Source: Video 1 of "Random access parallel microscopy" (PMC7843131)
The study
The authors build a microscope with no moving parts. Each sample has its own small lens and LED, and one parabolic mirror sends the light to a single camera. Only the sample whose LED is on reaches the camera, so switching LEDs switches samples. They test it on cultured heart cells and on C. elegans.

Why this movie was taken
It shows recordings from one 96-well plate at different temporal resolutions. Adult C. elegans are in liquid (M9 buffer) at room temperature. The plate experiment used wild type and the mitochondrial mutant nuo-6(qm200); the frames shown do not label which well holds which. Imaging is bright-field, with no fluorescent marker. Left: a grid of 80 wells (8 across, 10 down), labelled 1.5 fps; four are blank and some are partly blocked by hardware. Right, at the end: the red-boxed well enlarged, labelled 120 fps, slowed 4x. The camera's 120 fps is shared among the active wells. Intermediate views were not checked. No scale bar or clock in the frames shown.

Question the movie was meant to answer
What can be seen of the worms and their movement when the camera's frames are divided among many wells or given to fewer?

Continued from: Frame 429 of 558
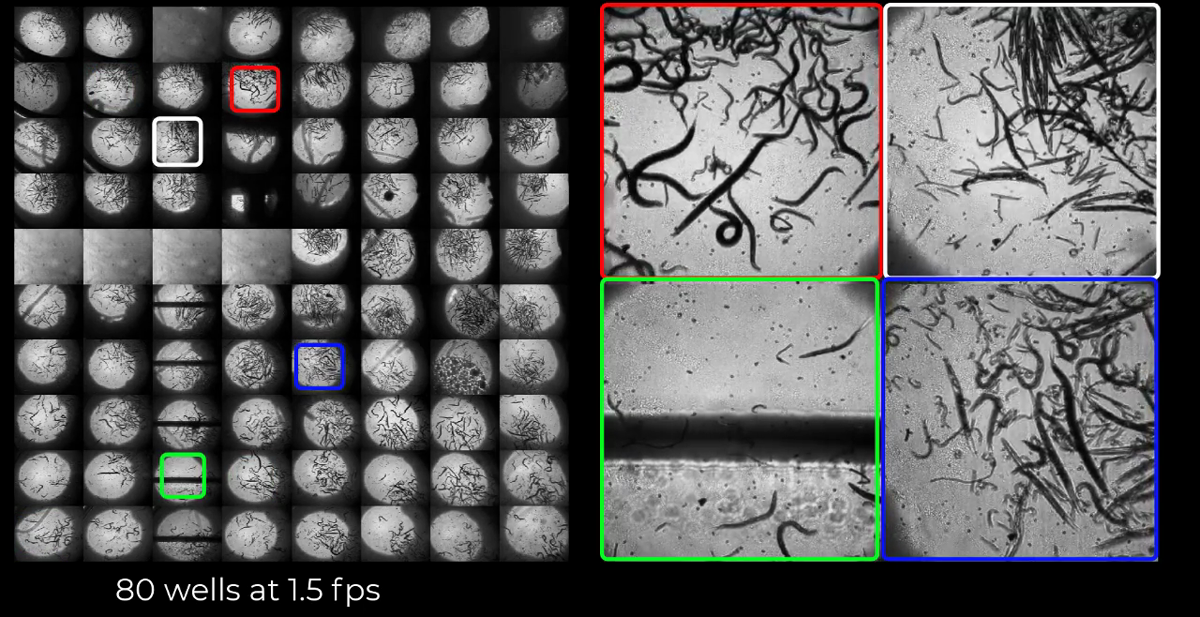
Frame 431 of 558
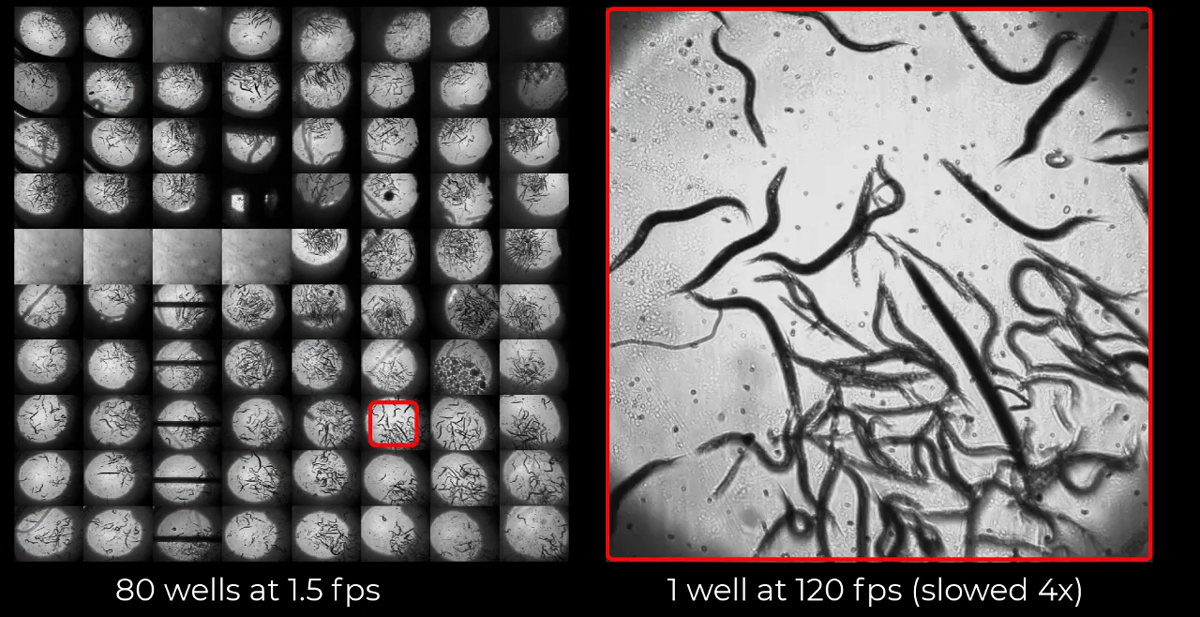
The worms shown are now a different population, so their new shapes are not a response. Adults in the open fluid hold shallow C- and S-bends, meaning muscle is shortened unevenly along their bodies, whereas a thick adult beside the tangle is almost straight. One frame cannot tell active bending from a held posture. Several bodies in the tangle look paler and more granular than the dark adults outside; they could be starved, dying or dead, or simply out of focus.

Many small ovals lie free in the fluid, about one-twentieth of an adult's length, the proportion expected for eggs. If they are eggs, hatching could supply the small worms seen in other wells.

At 120 fps slowed fourfold, each movie frame should represent 1/120 s, so a two-per-second stroke would take about 60 frames. The remaining footage covers only about one second of worm time: enough for two wild-type strokes, but only a third of the slow 3 s cycle estimated earlier.

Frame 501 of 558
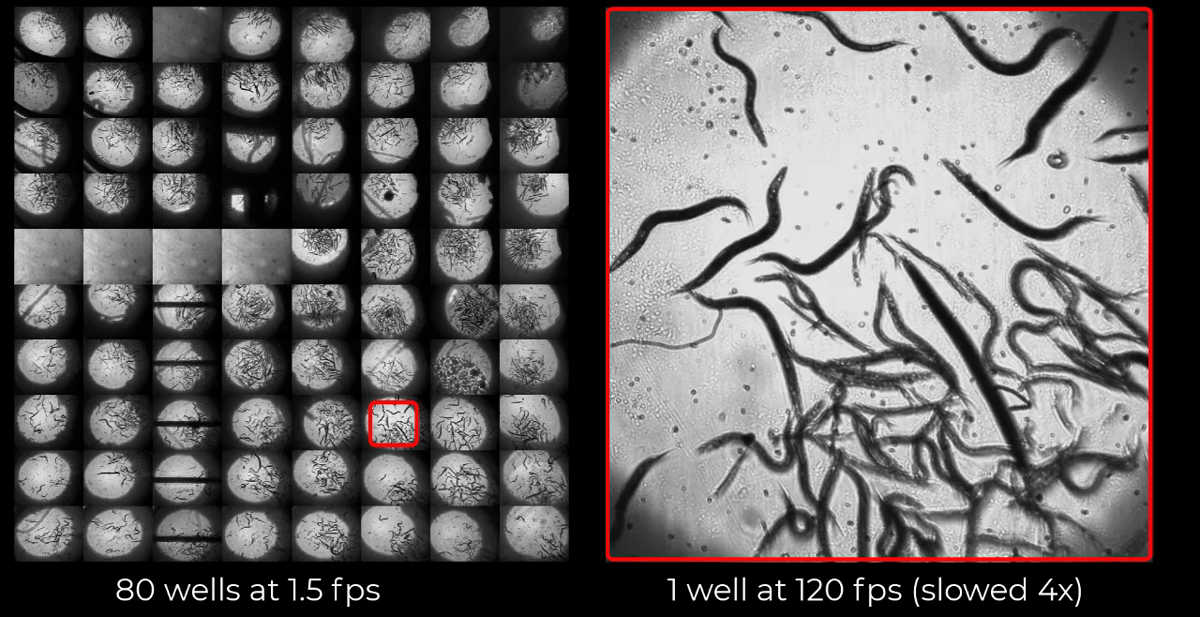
At least one worm is actively bending among mostly still neighbours. Where it crosses a darker body above the tangle, its free end starts curled to one side, straightens about a third of the way through, then hooks the opposite way, still tightening at the end. The new bend begins at the tip while the earlier one shrinks and shifts inward, as expected if body-wall muscle contraction switches sides and travels along the body. If that tip is the head, this is a forward-type wave; its base may be held by neighbours.

Seventy frames represent about 0.6 s of worm time, so one incomplete reversal implies a cycle of at least about 1.2 s. That is slower than a two-per-second stroke, and this sampling would not have missed faster beats.

Two adults at the margins also change their bends, while the probable eggs barely drift, so fluid flow is not driving them. The pale, granular bodies stay still, which makes dead or dying more likely, though half a second cannot exclude quiescence.

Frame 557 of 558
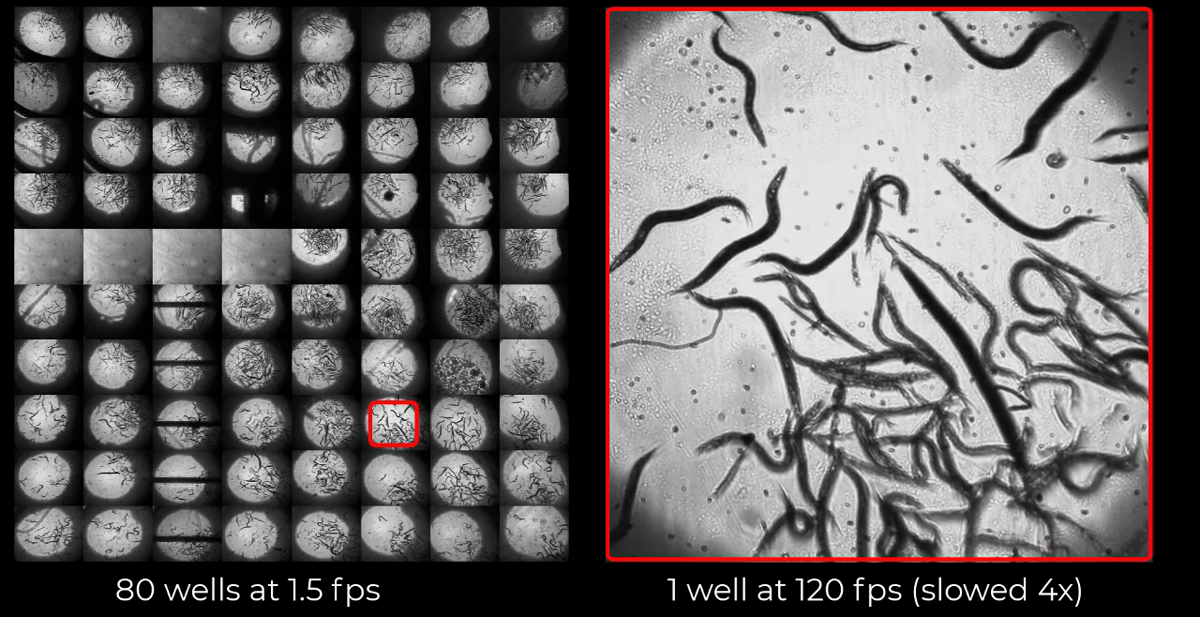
The bending worm above the tangle is completing one stroke rather than starting another. Its hook stays on the same side and broadens into a deep U that reaches further back along the body, while the remaining opposite bend near its base nearly straightens. This is what a wave of one-sided body-wall muscle contraction spreading inward from the tip would produce.

About 1.05 s of worm time has passed since this view opened with the worm curled the other way, and it has not begun to reverse. If the beat is regular, one cycle takes about 2 s or more, which raises my earlier 1.2 s minimum; a sustained turn is possible too. Low ATP, age, or drag from the neighbours probably holding its base could slow it.

It is not the only active adult. One at the upper margin, in open fluid, keeps shifting a smooth bend along its body, also without reversing, and one at the lower margin swings upright. The pale bodies and probable eggs stay put. At 120 fps these slow strokes are genuine, but without genotype they cannot be assigned to nuo-6.

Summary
*C. elegans* moves when motor neurons drive alternating contraction of dorsal and ventral body-wall muscle, paid for largely by mitochondrial ATP. In liquid, wild-type adults are known to make about two C-shaped strokes per second. Here, activity ranged from near-normal swimming to complete stillness, often within one well.

In the plate view (frames 1–151, about 13 s of worm time at 1.5 fps), worms changed posture without dispersing. In set 1 (159–269), an adult at the blue-boxed well's edge swam at about 1.5 strokes per second and a small, probably larval worm at about 1.1. Tangled adults in the green-boxed well reshaped slowly, while most adults in the two upper wells stayed straight and still. In set 2 (271–429), a large adult alternated bends with a cycle of about 2.6–3 s, a neighbour coiled repeatedly to one side, and a slender worm in the blue-boxed well quickened from a stroke every 0.8 s to one every 0.7 s. Most white-boxed adults stayed still, though one hooked its ends in turn. These times assume 30 fps playback. In the last well (431–557, about 1.05 s of worm time), one worm reversed its bend and carried it inward from its tip, implying a cycle of about 2 s or more. Two adults at the margins also bent; most others barely moved.

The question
The movie answers this partly. At 1.5 fps (1–151), all wells show worm density, coarse posture and some posture change, but beat rate is lost: a two-per-second stroke would alias, and one near 1.5 per second would look almost frozen. At 30 fps in four wells (159–429), still, slow and fast worms separate and whole stroke cycles can be timed. At 120 fps in one well (431–557), the spread of a single bend along the body can be followed, although the clip is too short for a full slow cycle. Magnification also rises, so visible detail is not due to frame rate alone. Without genotype labels, it cannot show a *nuo-6* effect, although those mutants are known to thrash more slowly than wild type [PMC6298126].

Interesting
1. Adults in one plate range from about 1.5 strokes per second to none (159–429), and small worms bend beside still adults. The range is clear, the cause unknown: genotype, age, contact with neighbours, quiescence, paralysis or death could each contribute. The clearest swimmers had open fluid beside them. Recording single, age-matched worms of known genotype would separate crowding from motor ability; touch and a death stain would test the still ones.

2. One adult coils, loosens and recoils to the same side (271–429), although its free end swings out and straightens. Its motor output may be biased, or one side's midbody muscle may relax poorly. I am fairly sure of the repetition but not the cause, and it is one animal. Longer recordings with calcium imaging of dorsal and ventral muscle would test this.

3. Pale, still bodies lie among probable eggs (431–557), and small worms occur in other wells. Adults may be starving, and starved adults are known to retain embryos that hatch inside them and kill them [PMC3229504]. Egg identity is likely; maternal death by internal hatching is a guess. Higher magnification, feeding, and egg-laying or sterile mutants would test it.

